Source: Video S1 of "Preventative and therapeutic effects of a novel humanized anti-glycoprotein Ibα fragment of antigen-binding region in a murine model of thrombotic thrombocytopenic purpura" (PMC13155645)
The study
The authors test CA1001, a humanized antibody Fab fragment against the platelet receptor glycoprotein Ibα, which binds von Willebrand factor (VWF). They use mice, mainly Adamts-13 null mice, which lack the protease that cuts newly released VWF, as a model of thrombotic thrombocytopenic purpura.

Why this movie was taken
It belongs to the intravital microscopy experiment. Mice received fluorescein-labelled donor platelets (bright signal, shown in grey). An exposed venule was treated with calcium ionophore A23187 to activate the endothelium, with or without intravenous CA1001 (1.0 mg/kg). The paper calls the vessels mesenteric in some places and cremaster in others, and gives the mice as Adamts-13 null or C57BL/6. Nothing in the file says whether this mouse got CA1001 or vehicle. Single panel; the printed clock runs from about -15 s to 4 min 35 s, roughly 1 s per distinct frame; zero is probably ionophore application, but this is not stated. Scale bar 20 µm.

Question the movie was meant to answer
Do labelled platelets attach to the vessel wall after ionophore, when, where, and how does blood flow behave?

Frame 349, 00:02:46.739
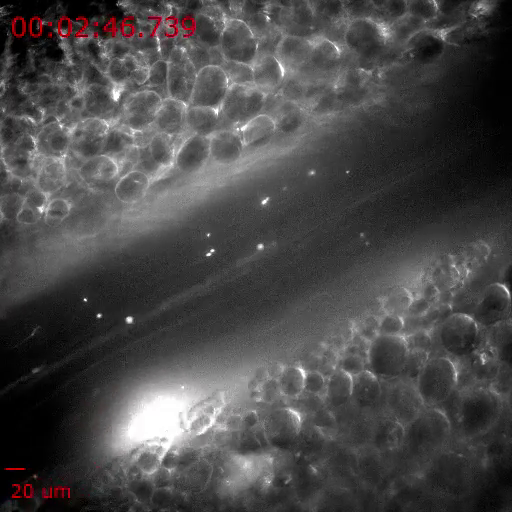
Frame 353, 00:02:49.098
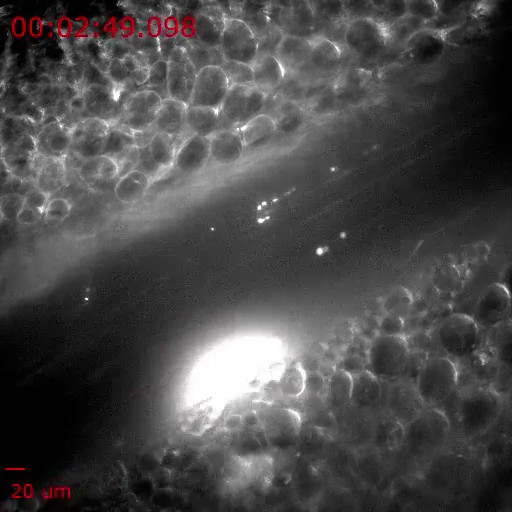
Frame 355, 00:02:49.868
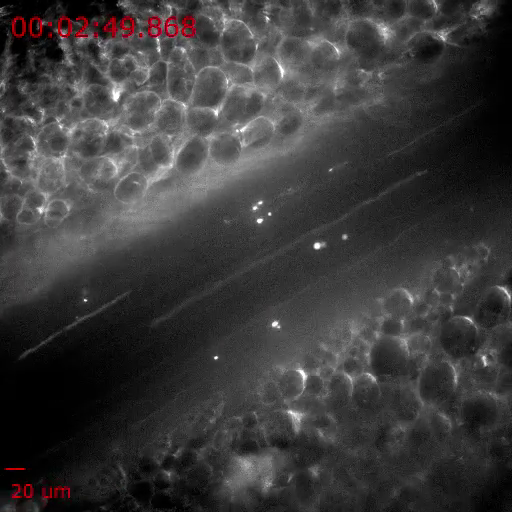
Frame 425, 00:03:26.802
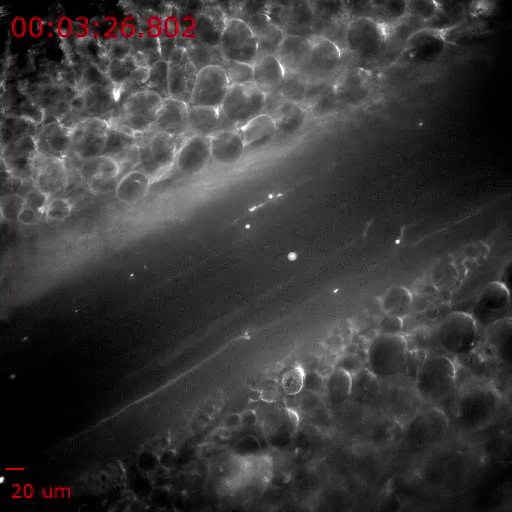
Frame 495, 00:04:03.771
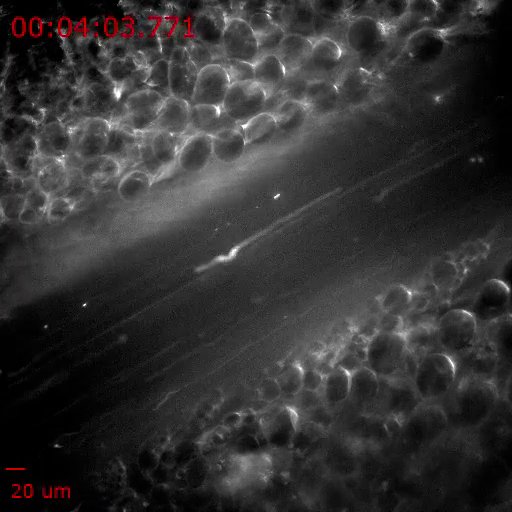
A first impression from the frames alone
Fat cells beside the lower wall light up locally after the last obvious large mass, with no bright mass in the lumen. Earlier, these same cells glowed only when a bright labelled mass slid beside them. At about 192 s (frame 396) the oval granular group brightens. At about 207-208 s (frames 425-428) ring-shaped fat cells roughly 100 µm downstream brighten, and near 241 s (frame 491) another patch close to that second site does so. Neighbouring cells do not brighten together, which argues against a global focus or gain change. A labelled aggregate may be passing out of focus, behind or below the fat cells along the curved wall. If the first two events are one body, its average speed is about 6-7 µm/s, like the visible masses. However, the sampled view near 200 s shows no clear intermediate glow, so they may be separate. This would weaken the summary's claim that large traffic stops at about 184 s.

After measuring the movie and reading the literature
Fat cells lit by clots passing out of view
After the last large bright clot leaves, groups of fat cells along one side of the vessel flash three times; one of the three flashes moves downstream, which suggests, but does not prove, that unseen clumps of labelled platelets slide past behind them.

The movie shows a venule edged by fat cells after ionophore treatment. Figure 3A places this vessel in the CA1001 row, so the mouse very probably received the antibody. Large labelled masses slide along the lower wall until about 185 s, and the fat cells glow as they pass. Do later glows, with no mass in view, mean that clots still pass unseen?

First, what is missing. No z-stack exists, so no source can be seen behind the fat. And only 1 of 3 glows clearly travels.

The glows themselves are real. A scan that did not use the reader's positions found exactly 3 in frames 387-555, all at the lower border, and none at the upper border or in deeper fat on either side. The same scan found 10 at the lower border while masses were passing. The first two stand well above quiet variation (31 against a quiet maximum of 9.7; 36 against 5.4), the third only modestly (13 against 10.3). Tissue shift was small in the first two, and the second has a light pattern unlike the resting texture.

The second event moves. A faint glow lies upstream at frame 419, two ring-shaped cells flare at 420 and fade over seconds, and cells farther downstream light at 432-434. The first shifts little and the third not at all.

The likeliest cause is labelled aggregates passing behind fat on the curved wall. Restriction to the border that carries masses, and weak lumen-side halos in all three, favour it. Fat droplets can act as lenses, but lensing was not tested here. Several results count against it: two events hardly move, the second fades in place, its pattern matches that under visible masses poorly, and an upstream control region also fluctuated. Labelled material in a small vessel within the fat is the main rival: a bright spot outside the venule appears at frame 411 and a residual lies further left by 428.

The reader's steady 6-7 µm/s body does not fit, because both sites are dark at frames 413-417 and the glow then shifts about 40 µm in one step. Nor do the glows show that large traffic continued: dim may mean small or deep.

The control movie has bright rings at its wall but never a quiet lumen, so it cannot test the idea. The paper does not mention the flashes. That fat disturbs light in mesenteric thrombus imaging is already known, which leaves a modest, one-movie observation.

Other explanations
1. Labelled platelets in a small vessel within the fat: about 15%. For: a compact spot outside the venule (residual up to 198) appears at frame 411 near (219,456), stays near (216,460) to 419, and a bright residual is at (205,473) at 423 and (194,473) by 428, so labelled material probably moves in the tissue. Also the deeper glow at frame 435. Against: 0 events lasting 3 frames in deeper fat, lumen-side halos, and the spot shifts leftward while E2 moves rightward.

2. Focus, gain or tissue movement: about 3%. Against: 3 events at one border and 0 elsewhere, after frame-wide change is removed; small shifts; light pattern unlike resting texture. For: E3 coincides with slow drift of about 2 px.

3. Dye uptake, leak or fluorescence change in the fat cells: about 4%. For: E2's steady fade at a fixed place. Against: abrupt onset, return to baseline in seconds, E2's downstream step.

4. Light from strings or platelets visible in the lumen: about 3%. For: the string at frame 423 lifts the lumen by 21-26. Against: E2 began before it and kept falling through it.

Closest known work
PMC8913794 (opened, passages), laser injury of mouse mesenteric veins: the authors used young mice "to minimize the impact of light diffraction by perivascular adipose tissue", excluded vessels with fatty streaks, and took z-stacks over the whole thrombus height. Same: fat around mesenteric vessels known to disturb light in thrombus imaging. Different: fixed thrombi; the passages read do not describe fat cells flashing as hidden bodies pass.

PMC8648767 (opened, passages): lipid droplets in human fat cells focus excitation and fluorescence; lensing also shown in porcine fat. Same: a mechanism for sharp rings. Different: cultured cells, no moving source in blood.

PMC13155645 (opened): source paper; flashes not mentioned.

PMC8310548 (abstract opening only, not opened): intravital method context.

What is left as new: 3 transient fat-cell flashes in one movie, 1 of which travels, after visible large masses end.

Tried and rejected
- Kymographs of the whole movie: show the large masses travelling, so they can detect travel; only short weak patches after about 188 s.
- Brightness centroid: contaminated by platelet trails; replaced by fixed regions and strips.
- E1 and E2 as one steady body: rejected (dark gap at 413-417, fast shift at 419-420).
- Travel of all events: rejected; 1 of 3.
- E2 pattern against visible-mass pattern: no match (r -0.12 to 0.21), does not help the explanation.
- Fixed-ring test in the control: inconclusive.
- Six literature searches gave no report of such flashes; not exhaustive.

